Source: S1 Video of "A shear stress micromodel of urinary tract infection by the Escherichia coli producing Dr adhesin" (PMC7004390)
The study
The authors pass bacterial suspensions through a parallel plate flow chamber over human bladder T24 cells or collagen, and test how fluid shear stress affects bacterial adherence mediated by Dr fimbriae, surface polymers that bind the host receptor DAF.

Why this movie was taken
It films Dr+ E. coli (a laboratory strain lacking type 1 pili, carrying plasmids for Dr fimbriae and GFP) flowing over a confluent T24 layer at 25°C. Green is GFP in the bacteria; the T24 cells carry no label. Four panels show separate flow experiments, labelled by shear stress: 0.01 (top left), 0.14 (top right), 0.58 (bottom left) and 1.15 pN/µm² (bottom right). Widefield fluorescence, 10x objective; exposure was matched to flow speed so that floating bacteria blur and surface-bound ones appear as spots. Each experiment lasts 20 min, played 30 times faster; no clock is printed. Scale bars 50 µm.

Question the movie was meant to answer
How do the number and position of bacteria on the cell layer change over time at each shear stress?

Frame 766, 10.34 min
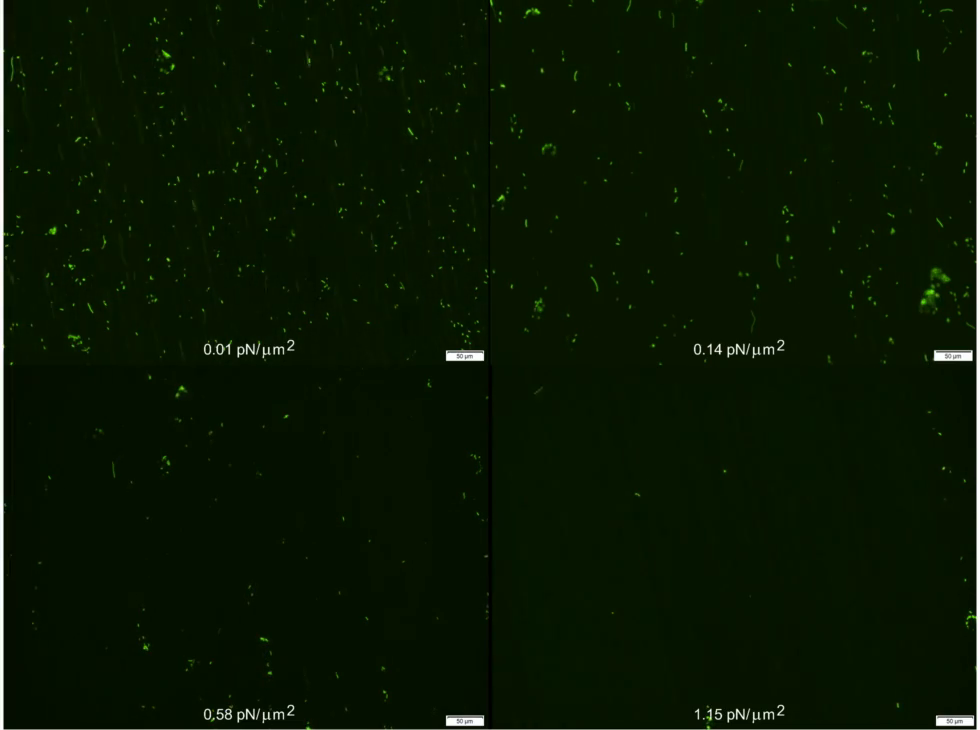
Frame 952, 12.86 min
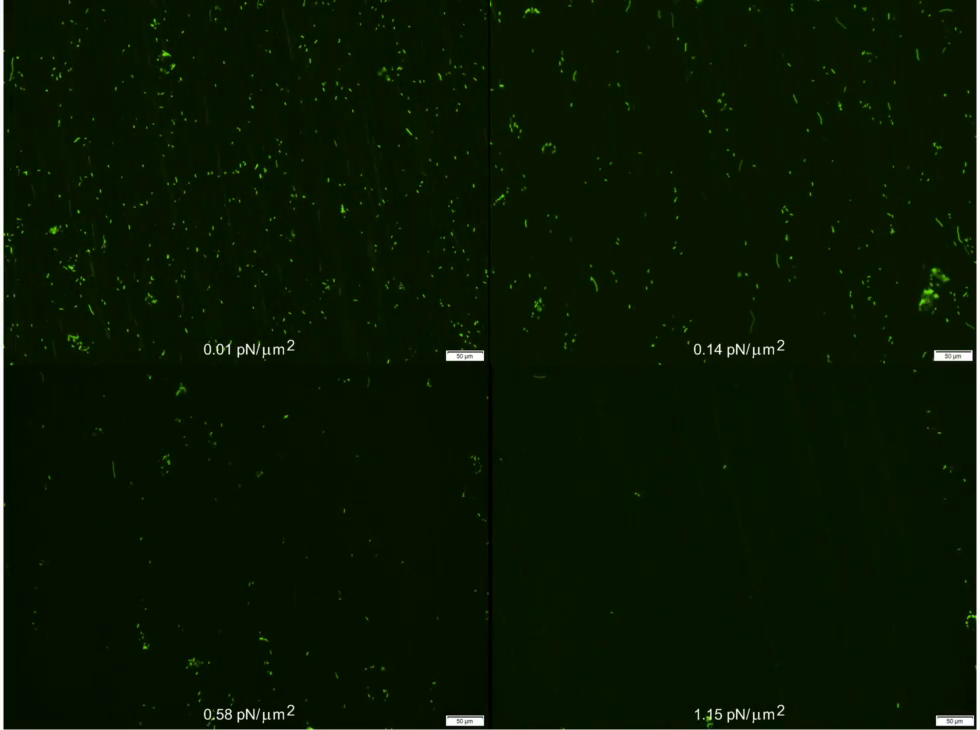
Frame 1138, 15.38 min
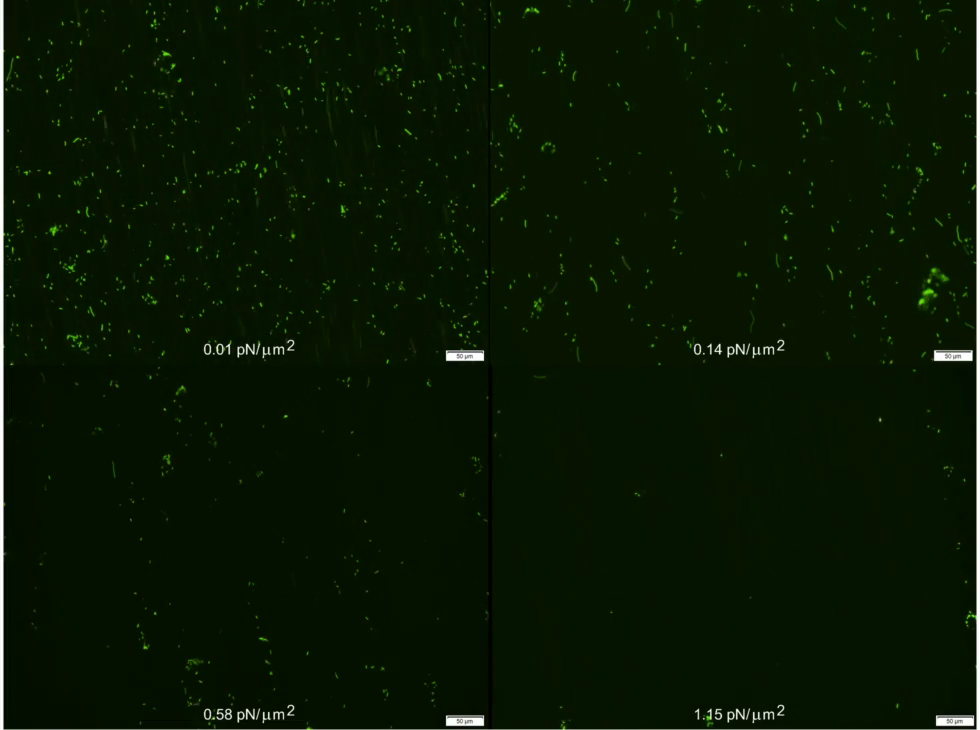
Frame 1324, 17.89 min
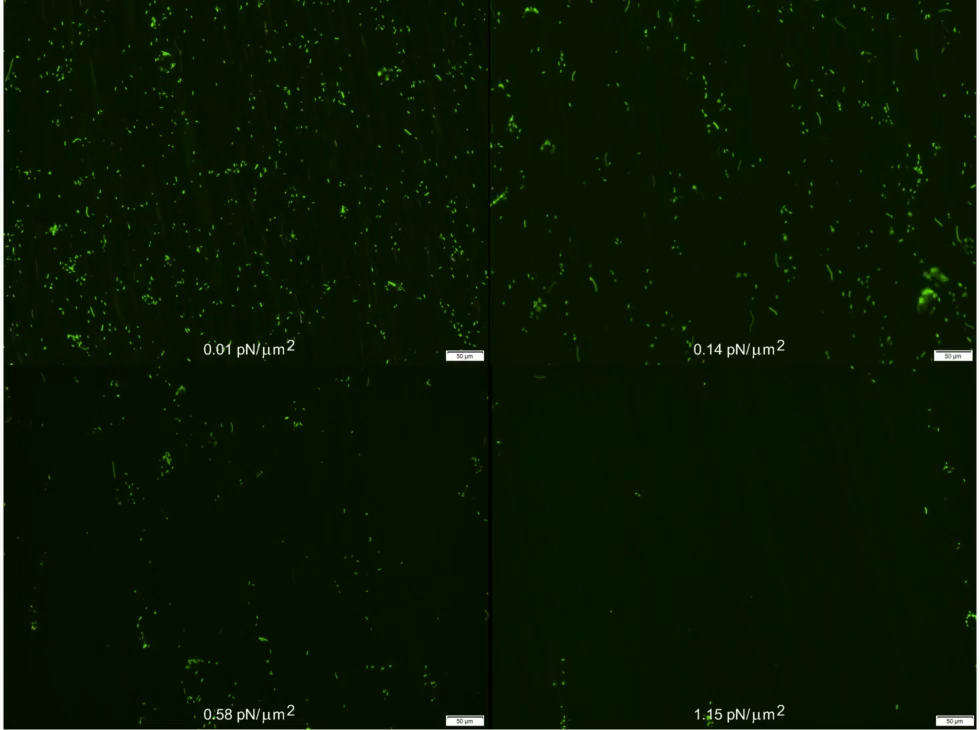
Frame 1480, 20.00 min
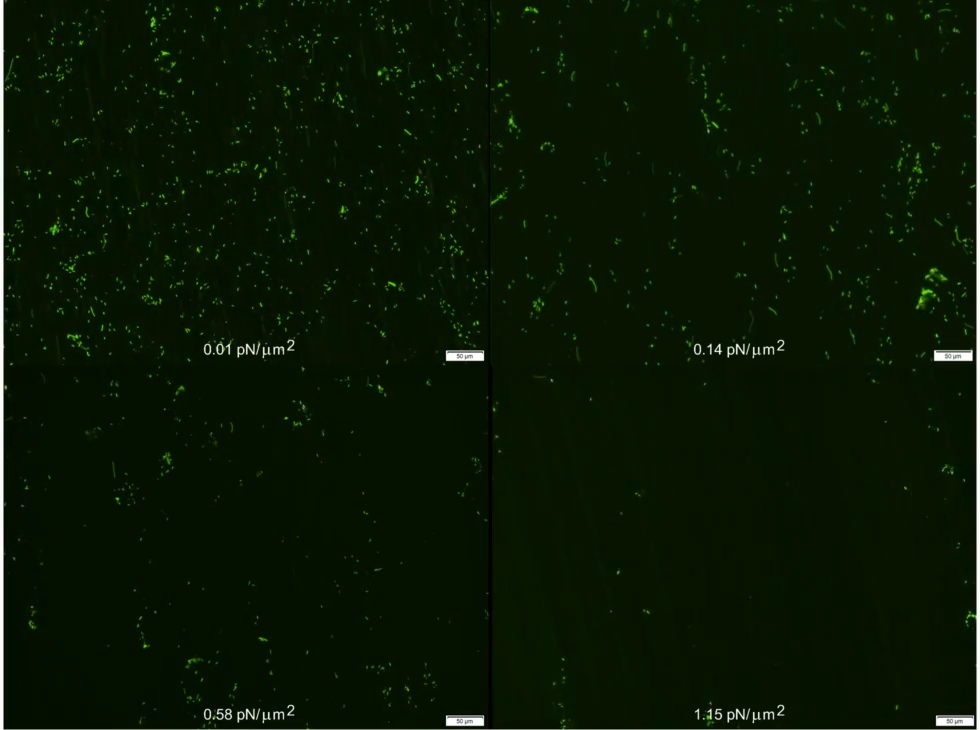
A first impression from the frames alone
A T24-sized area becomes sticky suddenly after about 16 min of little capture. Seen: about fifteen bacteria populate this patch mostly by 17.2 min, and soon afterwards several surround a lone cell elsewhere; the same field had captured slowly until then. A comparable burst made the 0.14 cluster between 1.1 and 1.5 min. Static DAF differences would predict capture throughout, so the onset itself is unexplained. Possible causes: one T24 cell changes state (rounds up, lifts or gathers DAF), a loose bacterial aggregate spreads, or early captures shelter later ones. Host responses to Dr binding, including DAF recruitment, are known from other work but cannot be seen here.

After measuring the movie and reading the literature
A cell-sized patch catches bacteria late, in bursts
Under fast flow, one cell-sized patch of a bladder-cell layer held at most two bacteria for about 15 minutes and then caught about ten more, mostly one at a time, over the last five minutes; the movie does not show what changed.

No test of cause is possible here: the host cells are invisible in S1 and there is no fixed-cell control. What can be tested is timing.

The patch the first reader described is real. It is cell-sized, held nothing for ten minutes, two bacteria until almost 15 min, then ten by 17 min and about a dozen at the end. Bacteria come mostly singly, some rolling in from upstream. Onset is a little earlier than stated.

Arrivals in the panel also rise with time. Shuffling arrival times among sites keeps that rise and each site's overall stickiness. The patch is then the strongest burst of its panel (10 arrivals against 3 expected, p=0.003), and leads in 10 of 18 detector settings. Rolling bacteria can be counted twice, so I repeated the test using only bacteria that never moved and had no track ending nearby just before. The patch remains top but weaker (p=0.045); the second late patch, a third, and the 0.14 cluster do not stand out. That is one of four patches.

The same strict test asked whether arrivals are bunched in general. At 0.58 they are: 21 close pairs against 7.6 expected, and 13 against 6.3 with all three patches removed. At 0.14 they are not (10 against 10.8), at 0.01 only marginally (p=0.054), and at 1.15 there are too few. Collagen shows none, but at lower shear. My earlier impression that bunching holds at 0.14 and above was due to moving bacteria, and I withdraw it. S9, with visible budding and rolling cells, is bunched in both Dr+ panels, partly because a rolling cell leaves bacteria behind.

The paper offers an ordinary cause: rolling bacteria stop at T24 cells that stand up from the layer, much as Salmonella stop at rounded cells. That is my best guess, at about 45%. It is not shown: bound bacteria used as markers gave no general sign of cell movement, and budding should also act at 0.14. Trains of arriving bacteria, or captures that help later ones, remain possible; two early bacteria sat in the patch for over four minutes without effect.

The paper plots whole-field counts and how long zones behind budding cells take to fill; I found no analysis of when a place becomes sticky. The addition is small: one patch and one panel in one movie. Phase contrast at several repeats, with fixed cells, would decide.

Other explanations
(1) Captures make later ones likelier (sheltering or receptor gathering), about 20%. For: strict bunching remains outside the patches at 0.58. Against: two bacteria sat in A for over four minutes, and one object in the second patch for 11 min, without effect; no bunching at 0.14; the downstream excess (1.77x) is not clearly above upstream (1.51x) or sideways (1.41x). (2) Uneven supply: trains of bacteria or groups released upstream, about 25%. For: rollers enter from upstream; two distant patches begin at 17.24 and 17.32 min; bunching at the fastest flow with enough events. Against: other arrivals did not jump then. Not testable further without imaging upstream. (3) Fixed receptor differences with constant local rate: T24 cells do vary in DAF (one overexpressing cell marked in Fig 1C), but this alone does not fit A or the 0.58 panel. (4) One aggregate spreading: rejected for A; open for the 0.14 clump. (5) Moving bacteria counted twice: this is a real artefact. It accounts for the excess I first saw at 0.14 (113 against 89±9, a check, becomes 10 against 10.8±3.1) and leaves 1.15 untestable; it does not remove that at 0.58. (6) Rolling host cell depositing bacteria: seen in S9 D, not seen at A. (7) Chance after looking at many places: panel-wide correction leaves p=0.003 to 0.045; four panels were scanned, so the strict value alone would not survive a further correction.

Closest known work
PMC7004390 (source, opened): nearest. Same bacteria and cells; raised cells increase local capture at 0.14-0.58. Left as new: the arrival-time analysis, namely one patch with a late onset and bunched arrivals at 0.58 on a layer described as confluent. PMC3406100 (opened, passages): Salmonella stop and dock at rounded cells and ruffles, and ruffles are invaded cooperatively; same idea of topography choosing sites; differs in swimming bacteria, without the imposed flow used here. PMC10117878 (opened, abstract-level passages): uropathogenic E. coli under flow on kidney epithelium, rolling and bound minorities, microcolonies by division; no local onset in what I read. PMC10383686 and PMC10710423 (abstracts only): static spatial differences in adhesion.

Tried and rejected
My first claim that bunching holds at 0.14 and above, with the same shear dependence as budding cells: withdrawn after the strict test. The second late patch, third patch and 0.14 clump as statistical repeats: each has no cluster in the strict test, although that test discards real arrivals near rollers and so has low power there. Constant local rate at A: rejected. Single aggregate at A: rejected. Panel-wide display or flow change: background constant, no step in frame differences. Host-cell movement from marker bacteria: null in general. Defocus: inconclusive. S9 scan tops: a curved filament split by the detector (B) and rolling-cell deposits (D), so not examples of patch A. S8 shows budding cells without bacteria. Collagen was filmed at lower shear, so surface and shear are not separated.

